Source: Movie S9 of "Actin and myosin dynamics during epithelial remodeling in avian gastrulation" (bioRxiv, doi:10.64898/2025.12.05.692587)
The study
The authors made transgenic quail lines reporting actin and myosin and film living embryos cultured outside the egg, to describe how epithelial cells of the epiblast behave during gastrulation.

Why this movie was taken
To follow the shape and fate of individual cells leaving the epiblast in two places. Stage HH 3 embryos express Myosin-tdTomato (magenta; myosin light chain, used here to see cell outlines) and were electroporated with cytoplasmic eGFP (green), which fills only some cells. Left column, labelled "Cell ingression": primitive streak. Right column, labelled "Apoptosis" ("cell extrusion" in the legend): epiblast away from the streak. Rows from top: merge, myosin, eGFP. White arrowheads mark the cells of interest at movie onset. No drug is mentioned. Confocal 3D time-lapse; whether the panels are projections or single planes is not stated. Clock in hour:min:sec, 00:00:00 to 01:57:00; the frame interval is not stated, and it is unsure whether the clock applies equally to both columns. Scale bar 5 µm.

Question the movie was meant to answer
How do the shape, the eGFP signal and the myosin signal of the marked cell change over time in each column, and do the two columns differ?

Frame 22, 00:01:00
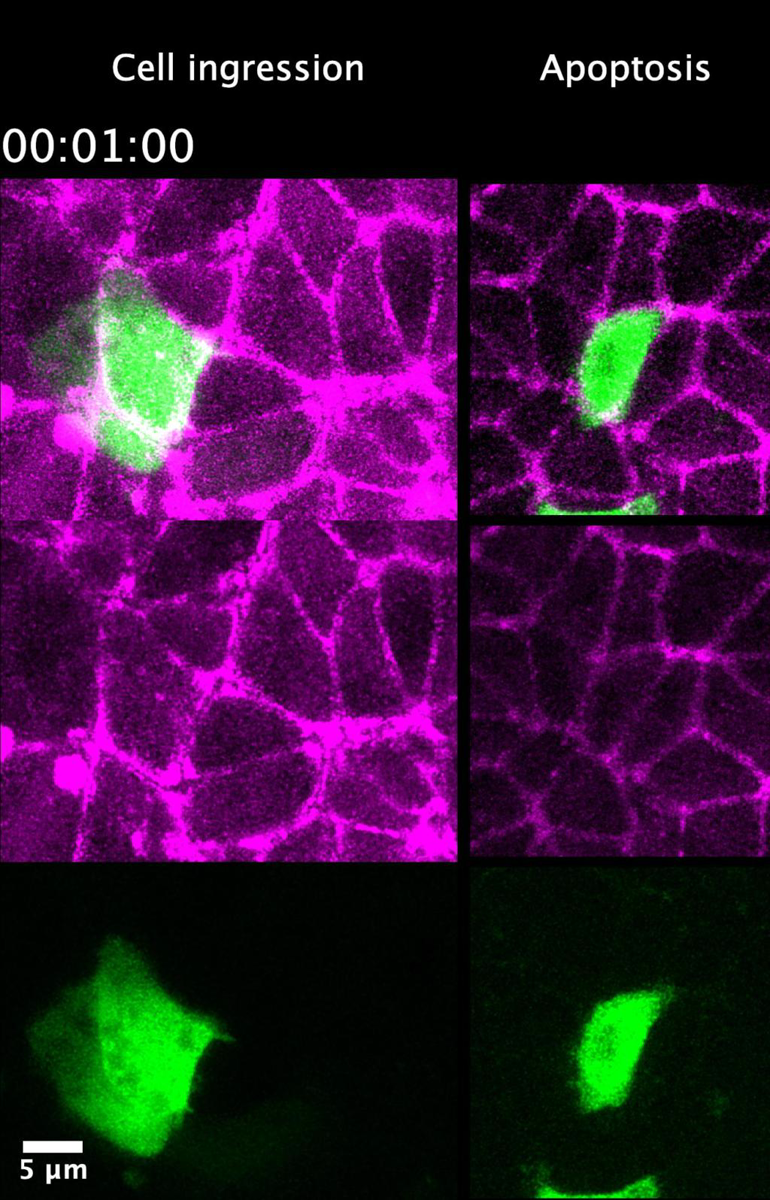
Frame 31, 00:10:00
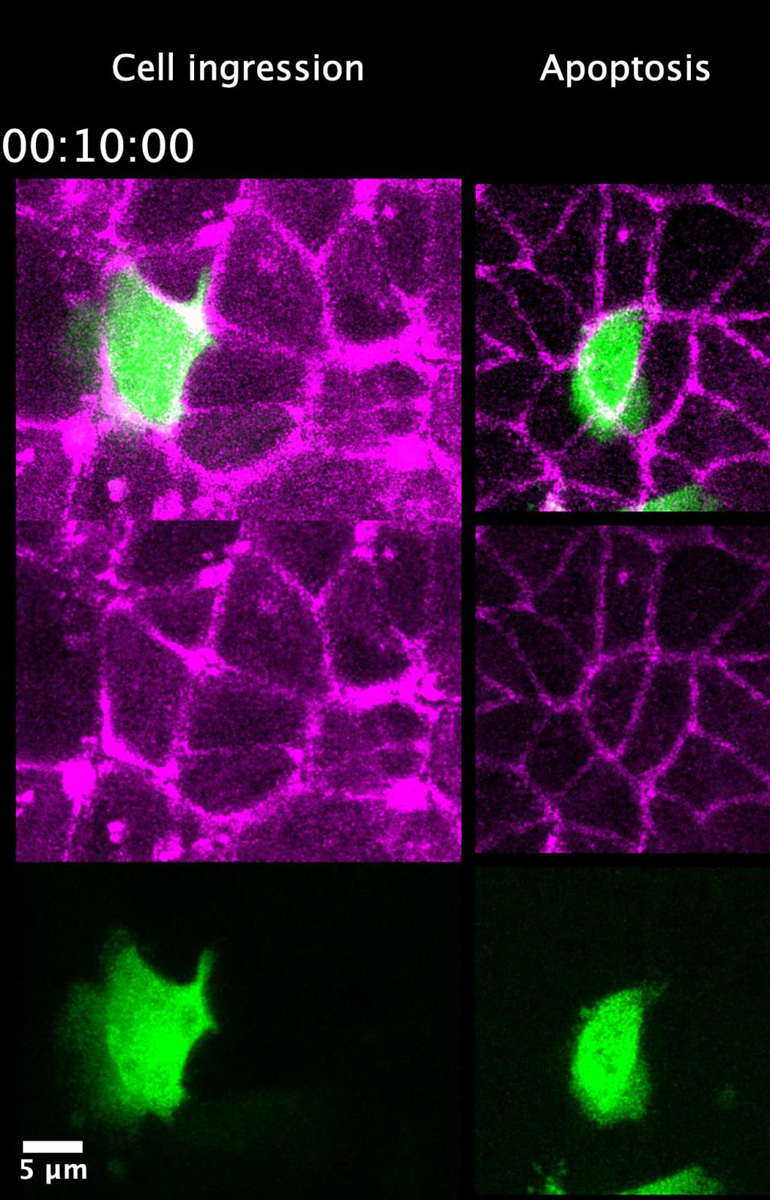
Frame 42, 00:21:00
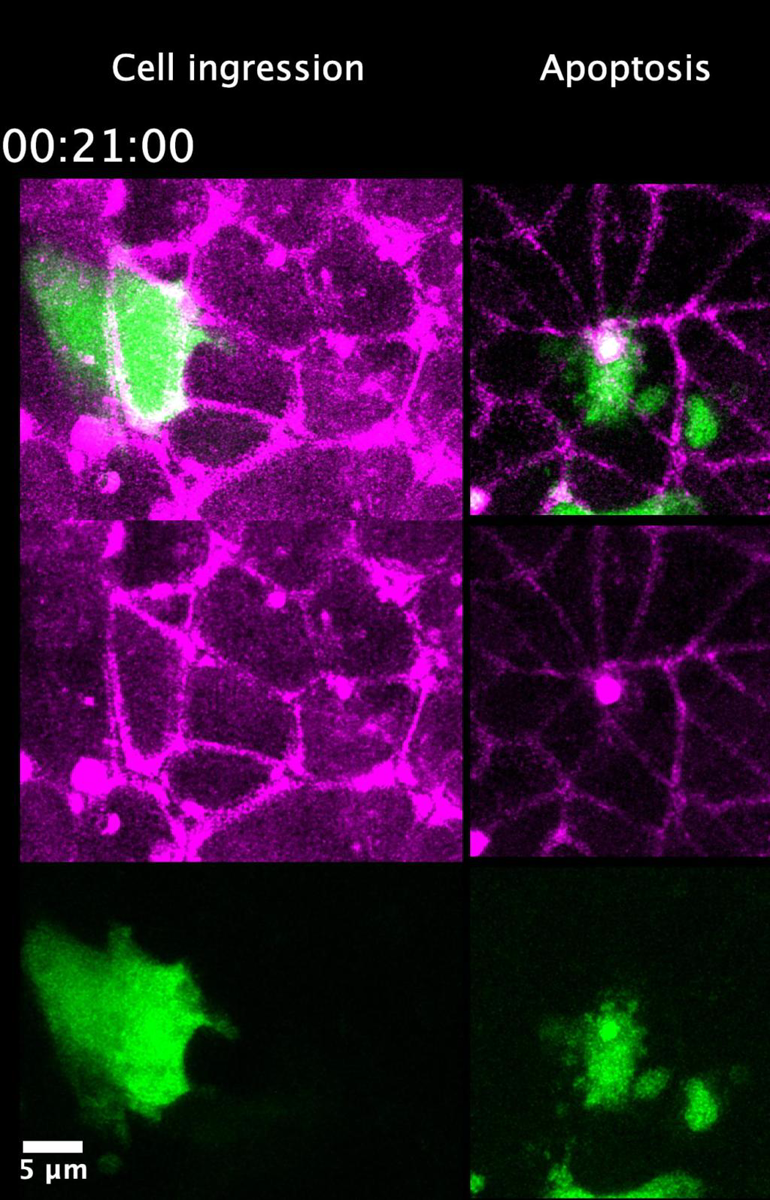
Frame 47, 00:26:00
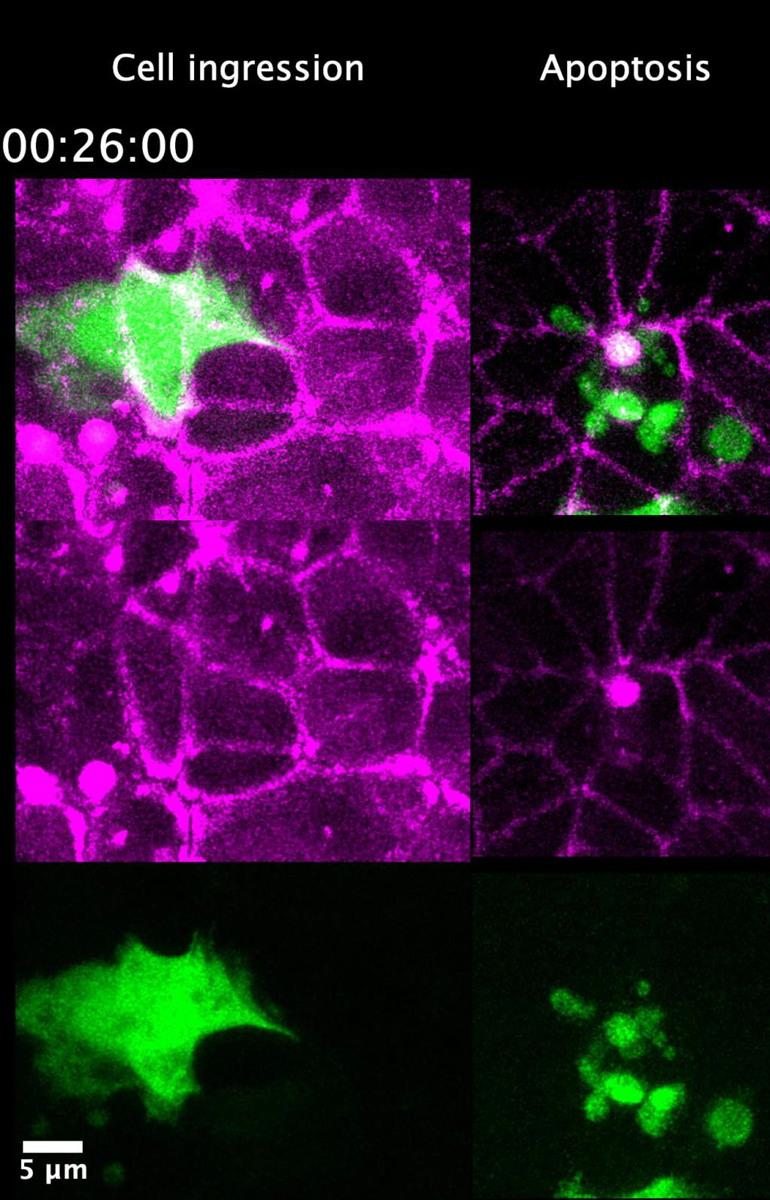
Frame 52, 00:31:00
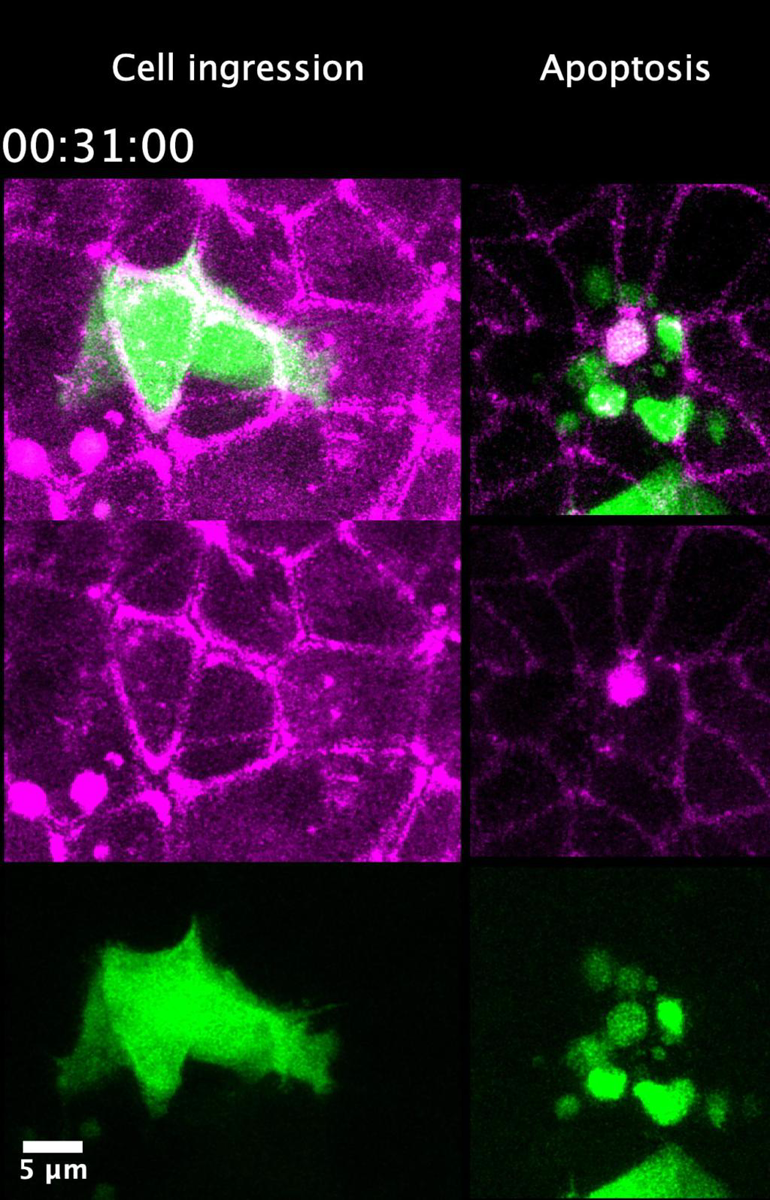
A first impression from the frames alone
The ingressing cell searches in several directions beneath the sheet while still apically anchored. Seen: the eGFP body spreads past one flank until about 00:26-00:31. It then extends under the opposite neighbours (about 00:31-00:56), withdraws, spreads under the large neighbour (about 00:58-01:35), and finally leaves along another junction (01:37-01:45). Each direction lasts tens of minutes and the switches take only a few minutes, while the apex remains open or tethered. Established: ingression is usually described as apical constriction, then basal movement, then mesenchymal migration. Inference: a migratory search with persistent phases may begin while the cell is still epithelial, and may pull on or steer its release.

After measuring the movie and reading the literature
A departing gastrula cell reaches out several ways
In one filmed quail embryo cell, the part beneath the sheet spread under neighbours on one side, then the opposite side, then a third and back, for about an hour and a half while its top was shrinking; a second cell did not show this.

The switching is seen in one cell and was absent in the one comparable cell (1 of 2). The tests that would show it is active, namely a side view of this cell, a membrane label, Rac or Arp2/3 inhibition and non-ingressing controls, cannot be run on these data.

During avian gastrulation, epiblast cells at the primitive streak shrink their apical surface and leave the sheet basally. In Movie S9 I measured eGFP more than 4 µm from the apex of the marked cell each minute. The body first lay below and left in the image, formed a left lobe at about 17-27 min, swung right at 28-33 min and stayed there until 56 min. By 60 min it lay mostly under the large lower neighbour, remaining until about 94 min; by 99 min it was on the right again. Outside the weakly polarised interval around 10-30 min, direction hardly depends on threshold. Hand outlines put the apex at 83 µm² at onset, 46 at 23 min, 22 at 50 min and 3 at 89 min, so two of three changes preceded apical closure.

Active protrusion is the best explanation, at about 65%. Opposite lobes coexist during the first change, and edges carry ruffles, spikes and trailing fibres. In the second, the projected body moved about 5 µm while the apex moved about 1 µm. Several measurements go against this. Myosin frame agreement is lowest exactly during the first change, so the surrounding tissue or imaging depth was changing too; a registration jump falls within the second. Only the third is free of both. Projected area also drops from 200 to 88 µm² and jumps back, probably through refocusing. Passive tilting by neighbours therefore remains a serious rival.

In Movie S10 an ingressing cell has a narrow neck over a spreading foot, but the foot stays on one side, as measured along one axis. Movie S4 cannot resolve single lobes; the apoptotic cell in S11 stays block-shaped until it fragments.

The paper already reports 'high basal protrusive activity' before apical constriction is complete, citing this movie. Its Supplementary Fig. 3A shows this cell at four times and omits the left and first right phases. I found no description of direction or dwell time; the schematic Fig. 5 was not viewed. Protrusions by apically attached delaminating cells are known in zebrafish. What remains new is the timed order of directions in one cell. 'Search' is a metaphor; steering or pulling on release is untested.

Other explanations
1. Passive tilting or shear by neighbour rearrangement (about 25% as main cause). For: S10's foot is largely a tilted body; neighbours rearrange in S9, fastest during the first change. Against: coexisting opposite lobes, ruffles, spikes.
2. Changing focal depth showing different parts of a multi-lobed cell (about 8% for the whole sequence; likely for the steps at frames 78 and 105-106). For: jumps, brightness and area steps. Against: new edges advance over several frames; the third change has no jump.
3. A second labelled cell (about 2%). Against: one mask continuous with the apex until late. A much dimmer labelled profile and debris exist. The area drop to 88 µm² means constancy of area cannot be used as evidence.
4. Behaviour of all epiblast cells, not only ingressing ones: not excluded, compatible with active protrusion. The one bright neighbour in S10 shows no obvious switching lobe by eye, but is saturated and cut by the field.

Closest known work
Nearest: PMC8460252 (opened by keyword passages): zebrafish dorsal forerunner cells delaminate by apical constriction and make dynamic lamellar and filopodial protrusions before losing apical attachments. Same: protrusive while tethered. Differs: fish cell clusters, contact-seeking role; no reorientation of a single streak cell in the passages read.
Left as new after that paper and the source paper: only the timed order of directions in one quail cell.
PMC6450669 (passages): mouse mesoderm extends and bifurcates protrusions, suggesting exploration; described after leaving the streak.
PMC3115907 (passages): chick placodal cells have short processes during ingression; neurons.
PMC5589415 (passages): basal bulging with apical narrowing as shared ingression plan; its frog cells lack locomotory lamellipodia.
PMC8296657 (passages): zebrafish neural crest detaches, blebs, then becomes protrusive; contrasting order.
PMC10171865 (keyword search gave no match; abstract): mouse streak ingression; its content on basal protrusion not assessed.
PMC8995095 (abstract only): sub-apical lateral protrusions in chick neuroepithelium.

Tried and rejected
Watershed of the apex on myosin: unstable (0.8-32 µm²), replaced by hand polygons, which are approximate. First eGFP measurement cut the panel, redone at fuller height. Threshold artefact: rejected. Duplicate frames: only the opening hold. Focus jump as sole cause: unlikely for the whole sequence, but not excluded for details at frames 78 and 105-106; the first change also falls in the period of lowest frame agreement. Constant area as evidence for one cell: dropped, since area falls to 88 µm². Repeat in S10: not found; the lowest xz band lies left of the apex at all sampled times while attached, but xz is blind to the other axis, the apical band may include the bright neighbour, and the projection was judged by eye only, where the lobe fluctuates in length. Steering, pulling on release, basement membrane crossing: no test possible.

